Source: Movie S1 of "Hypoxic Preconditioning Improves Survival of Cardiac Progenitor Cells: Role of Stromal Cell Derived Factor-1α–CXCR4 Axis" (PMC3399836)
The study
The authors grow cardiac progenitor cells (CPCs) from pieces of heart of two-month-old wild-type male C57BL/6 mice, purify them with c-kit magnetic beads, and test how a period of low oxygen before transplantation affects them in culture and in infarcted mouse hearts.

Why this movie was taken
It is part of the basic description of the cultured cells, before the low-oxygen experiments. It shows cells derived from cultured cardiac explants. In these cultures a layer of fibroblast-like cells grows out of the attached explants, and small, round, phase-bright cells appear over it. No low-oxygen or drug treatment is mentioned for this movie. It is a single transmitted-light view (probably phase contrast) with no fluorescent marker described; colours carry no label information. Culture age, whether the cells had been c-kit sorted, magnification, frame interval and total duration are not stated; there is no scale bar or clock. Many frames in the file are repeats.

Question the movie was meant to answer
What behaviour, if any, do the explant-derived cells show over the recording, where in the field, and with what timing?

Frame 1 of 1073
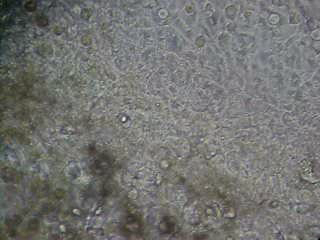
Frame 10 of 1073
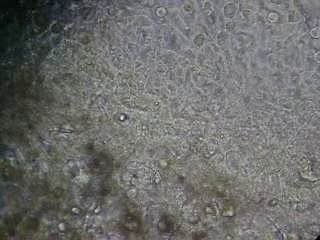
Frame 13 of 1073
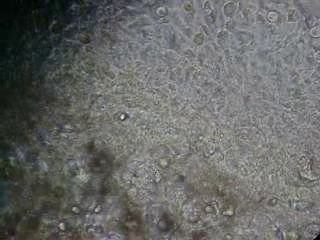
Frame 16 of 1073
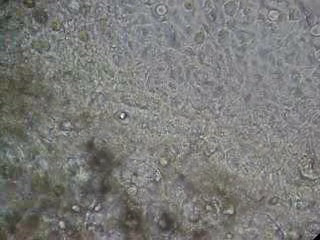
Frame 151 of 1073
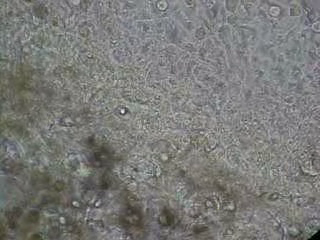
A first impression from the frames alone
The beat is strongest in the thin outgrowth and nearly absent around the likely explant remnants. Seen, by tracking through the file: about 174 brief pulls. The margin first seen in shadow and the far side of the sheet converge within the thin sheet, while the bright pair and tissue near the dark patches move much less. Established: fibroblasts alone do not twitch rhythmically, so working contractile cells are implied. Inference: if the only motor were muscle inside the explant remnant, movement should peak there. The pattern instead suggests contractile cells in or under the outgrowth. They could be shed or surviving adult cardiomyocytes, or cells that began beating in culture (unusual beating cells from adult mouse heart: PMC5264617; shed muscle fragments have been blamed in neonatal cultures: PMC3666231). An alternative is that the dense tissue does contract but is too stiff or firmly anchored to move.

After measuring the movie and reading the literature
Heartbeat-like squeeze sits in a band beside dense tissue
In this single culture field grown from adult mouse heart pieces, each beat squeezes a strip along the edge of the thick tissue, while the dark patches shorten little or not at all and the fibroblast-like sheet on the far side barely moves.

What cannot be tested comes first: there is one field, no second movie, no stain, no calcium signal and no stiffness measure. The map says where tissue shortens, not which cells do it or how hard other regions pull.

The culture beats. After removing hand-held camera motion, one pattern holds 75% of local motion and recurs about 173 times, roughly every six file frames. Comparing 82 clean beats with their neighbouring frames gives a map that repeats between early and late beats (r=0.998); a sign-flip null gives a tenth of the peak strain.

Shortening lies in a diagonal band from the upper-left margin, past the bright cell, to the right. It covers 18% of tiles and carries 68% of the shortening. The mid band shortened more than all five dark or dense regions in 82 of 82 beats, and only 9 of 176 strongly shortening tiles lie in the darkest quartile. Artificial contractions are recovered equally in dark and thin regions, at about 63% of true size, so the dark tissue is trackable.

The reader's wording needs two corrections. 'Strongest in the thin outgrowth' misleads: the clearest spindle-cell sheet is the stillest region, at the noise floor of 0.10 px. The band is the zone bordering the thick tissue. And dark tissue is not still: the left patch moves 1.5 px toward the band, in 82 of 82 beats. It shortens little, which speaks against firm anchoring there. Evidence the other way: one dark patch shortens slightly in 73 of 82 beats and the left in 55 of 82, so weak activity remains possible, as does isometric force in the bottom patches.

The best reading is a strip of contractile heart-muscle cells in or under the border zone, moving its flanks inward. Coupling, depth, cell type and origin are inference. Buried explant muscle within the band fits equally well. The dark patches may not be explants at all: those in Figure 1 are black and opaque, these are translucent. So 'the explant remnant is silent' is not established.

The paper reports beating and credits differentiated progenitors; its Methods list no muscle marker or lineage label, and none of its four figures shows this field. Beating areas beside quiet fibroblast-like cells are known in adult guinea-pig cultures, beating cells from adult mouse heart are known, and compression flanked by tension is usual in beating tissue. What is left as new is the map of this one field: sound, modest, and silent on whether the beating cells are old or new.

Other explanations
1. Muscle in the visible dark patches is the motor. For: weak shortening of dark patch (100,145) in 73/82 beats and of the left patch in 55/82. Against: both shorten less than the mid band in 82/82 beats and move toward it; the bottom patches show no net shortening (+0.05%, 44/82), although injected strain is recovered there. About 8%.
2. Dense tissue contracts but is too stiff or anchored to move. For: the bottom patches move only 0.15-0.25 px; no force test exists. Against: the left patches move 0.7-1.6 px, so they are not anchored. Stiffness without anchoring remains possible. About 25% as an added contributor.
3. Surviving explant muscle, a shed fragment or a thin spread explant edge lies within or beneath the band. For: the band follows the thick-tissue margin; the dark patches here are translucent, unlike the black explants of Figure 1A-C, so the true explant may be elsewhere; explants can be incorporated into outgrowth. Against: nothing in transmitted light. About 45%; it is one form of the main explanation and would refute the reader's 'outgrowth' reading.
4. An off-field motor at upper left as sole driver. Against: that corner moves rightward, into the field, in 82/82 beats, whereas a puller outside would draw it out. Under 10%; further active tissue outside the field is likely enough.
5. Camera shake, lamp or compression artefact. Against: differential convergence with a still upper-right region in the same frames, plus sign-flip and injection controls. Under 1%.

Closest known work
Nearest opened: PMC6811548 (passages). Adult guinea-pig sinoatrial cells in culture form synchronous beating clusters beside flat fibroblast-like cells that lack cardiac proteins. Same: adult-heart culture, beating area against a quiet fibroblast-like layer. Differs: species, dissociated cells, no strain map in the passages read, identity stained.
- PMC9313223 (opened by passage) and PMC5264617 (abstract only): atypically shaped beating cardiomyocytes from myocyte-depleted adult mouse heart. Same: adult mouse, spontaneous beating. Differs: not explant outgrowth, no tissue map.
- PMC3666231 (opened by passage): review; cardiospheres from neonatal but not adult mouse explants beat; shed myocardial fragments proposed, and lineage data against it.
- PMC2745677 (opened by passage): lineage tracing argues against contaminating fragments, yet describes explants rounding and being incorporated into outgrowth.
- PMC6895104 (opened by passage): image correlation of beating cardiomyocyte tissue; compression at the contraction centre, tension either side. Same signature, other cells.
Left as new: only the map for this adult mouse explant field, i.e. shortening beside the dark tissue, with part of that tissue moved toward it.

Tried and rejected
Raw frame differences did not reveal beats because of compression noise and hand-held drift. Whole-frame registration gives only relative motion; the zero was set by beat minus neighbouring frames, with null triplets at 0.09 px, so the 0.10 px of the upper-right sheet is at the noise floor. A travelling wave was sought and not resolved. Brightness as proxy for thickness does not predict displacement. The idea that all dark patches have exactly zero strain was rejected: two shorten slightly. The first registration call failed on a version argument and was rerun. The peak finder caught 147 beats because of exclusions and threshold; the integrated phase count is preferred.

